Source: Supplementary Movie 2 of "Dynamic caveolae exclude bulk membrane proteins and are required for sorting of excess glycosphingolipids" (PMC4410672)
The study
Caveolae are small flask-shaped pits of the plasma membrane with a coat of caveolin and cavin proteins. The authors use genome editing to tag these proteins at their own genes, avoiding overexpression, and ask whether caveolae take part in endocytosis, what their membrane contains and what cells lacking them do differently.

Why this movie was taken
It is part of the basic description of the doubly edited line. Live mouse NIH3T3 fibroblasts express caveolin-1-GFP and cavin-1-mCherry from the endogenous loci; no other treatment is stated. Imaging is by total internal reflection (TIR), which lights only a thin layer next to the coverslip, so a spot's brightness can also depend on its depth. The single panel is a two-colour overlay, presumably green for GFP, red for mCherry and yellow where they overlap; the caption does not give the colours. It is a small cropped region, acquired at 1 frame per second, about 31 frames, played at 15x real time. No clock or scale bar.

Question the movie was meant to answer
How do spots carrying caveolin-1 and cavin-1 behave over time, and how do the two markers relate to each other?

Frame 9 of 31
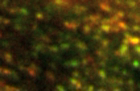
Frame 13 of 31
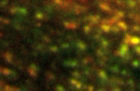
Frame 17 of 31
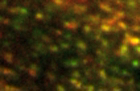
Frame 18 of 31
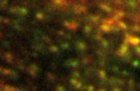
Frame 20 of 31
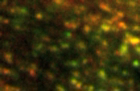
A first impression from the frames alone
A caveolar spot creeps toward an isolated caveola, then turns sharply and starts fast directed travel. Frames: a small spot with both coat markers creeps about two of its own widths in 12 s, heading toward the isolated caveola. Within about two seconds it turns through a large angle and covers nearly three widths, while its neighbours stay still. Inference: release of a tether, scission of a neck, or capture of an already free vesicle by a motor would each give a sudden change in both speed and heading. The creep could be lateral sliding of a pit still joined to the membrane, which would make this the moment of its release. The link across the turn rests on one dim intermediate position, so two objects remain possible.

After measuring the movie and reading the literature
Creeping caveolar spot turns, then travels in bursts
In this movie one tiny spot carrying both caveola coat proteins creeps for about 12 seconds, dims, turns by about 55 degrees and then travels several micrometres in bursts with pauses, which fits ordinary stop-and-go vesicle transport and does not show the moment a caveola lets go of the cell surface.

No test here can say whether this spot was attached to the cell surface: there is no neck marker, surface-access probe or labelled microtubule. What follows concerns one spot in one movie.

The first reader's observation holds. The spot, carrying caveolin-1 and cavin-1, creeps about 0.6 µm in 12 s, then at frame 13/14 turns 53-60 degrees and covers about 0.8 µm in two seconds. The isolated caveola stays within 0.1-0.2 px. The doubtful link at frame 14 is sound: the spot is 8-10 times above noise in both channels, its green and red images are offset along the new path as sequential exposure would give, an unrelated transient would lie within 4 px of a chosen point about 0.3% of the time, and straight tracks all but vanish when frames are shuffled. The spot can be followed to frame 31.

The turn is not a clean beginning. From frame 8 the spot already moves directionally and accelerates, and by frames 9-13 both coat proteins have dimmed to 0.57-0.70 of their early level; none of 34 static spots does this. That could be a small move away from the coverslip before departure, but the red signal partly or wholly recovers during the run, depending on the measure, and the channels disagree later. Depth is therefore untested.

The spot also nearly stops twice more, as slowly as it crept, and sets off again both times. In Movie 5 the authors' arrowed structure, positive for the endocytic tracer CTB, sits for about 41 frames, moves, pauses and runs, without dimming first. So slow movement does not show attachment and a sudden start does not show release. The simplest reading is stop-and-go vesicle transport with a change of track. Scission in the preceding seconds remains possible.

Other movies add little: Movie 3 shows a run slowing to a stop, Movie 1 is too dense for my linker, and Movies 6 and 7 were viewed but not tracked.

The paper made this movie for this spot, follows it in Fig. 2a and infers a free vesicle. I found no description of creep, turn or dimming. The figure's panels match frames of roughly 1 to 27 under labels 0-6 s and skip 12-14, hiding the switch. The nearest paper opened, PMC9929934, reports slow caveolae with occasional directed leaps. This is a clear example of a known behaviour; the dimming before the run is its one unexplained feature.

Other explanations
1) Scission or tether release of a surface caveola around frames 8-13, then transport: ~20%. For: both coat proteins dim before the run (0 of 34 static spots do). Against: no neck or surface marker; dimming precedes the turn; red recovers during the run; equivalent slow phases recur; the Movie 5 case moved off without dimming.
2) Membrane-connected throughout, pulled sideways: ~7%. For: stays in the TIR field. Against: bursts of 0.5-0.6 µm/s over ~5 µm, which the authors hold incompatible with continuity with the membrane.
3) Two objects: ~2%. Against: frame 14 signal in both channels, colour lag along the run, rare transients, no spot left behind or waiting ahead.
4) Drift, focus, spliced frames: <1%.
5) Contact with the isolated caveola: not supported, closest approach 8.8 px, ~0.5 µm.

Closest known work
Nearest opened: PMC9929934 (by keyword). TIRF tracking of caveolin-1-mCherry: stably connected caveolae show 'slow diffusional lateral movement with occasional leaps of directed motion' (Fig. S1A, not viewed); fast, long tracks are read as fissioned caveolae. Same: slow movement with directed leaps. Differs: one coat protein, every 3 s. Left as new: one 1 Hz example with both endogenous coat proteins, a measured turn and dimming before it. It also shows that leaps alone do not prove detachment.
PMC4410672 (source, opened): same object and free-vesicle inference; no description of the switch.
PMC7939723 (review, opened by keyword): lateral movement and detachment of caveolae; only its reference list, not a passage I read, names Pelkmans and Zerial 2005 on kiss-and-run, which I did not open.
Abstracts only: PMC7054752 (surface confinement, fission/fusion cycles), PMC4195697 (insulin granules with stationary, diffusive-like and directed modes), PMC7650580 (vimentin arrests caveolin-1 vesicles).

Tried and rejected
Two objects; drift or focus; contact with the isolated caveola. Automated run search in Movie 1: at or below the shuffled null, so no evidence either way; five creep-to-run candidates, none convincing. Dimming as ordinary fluctuation: 0 of 34 static spots. Dimming as a simple move deeper: weakened, since red recovers while the spot runs. Dimming as a general prelude to departure: not seen in Movie 5.

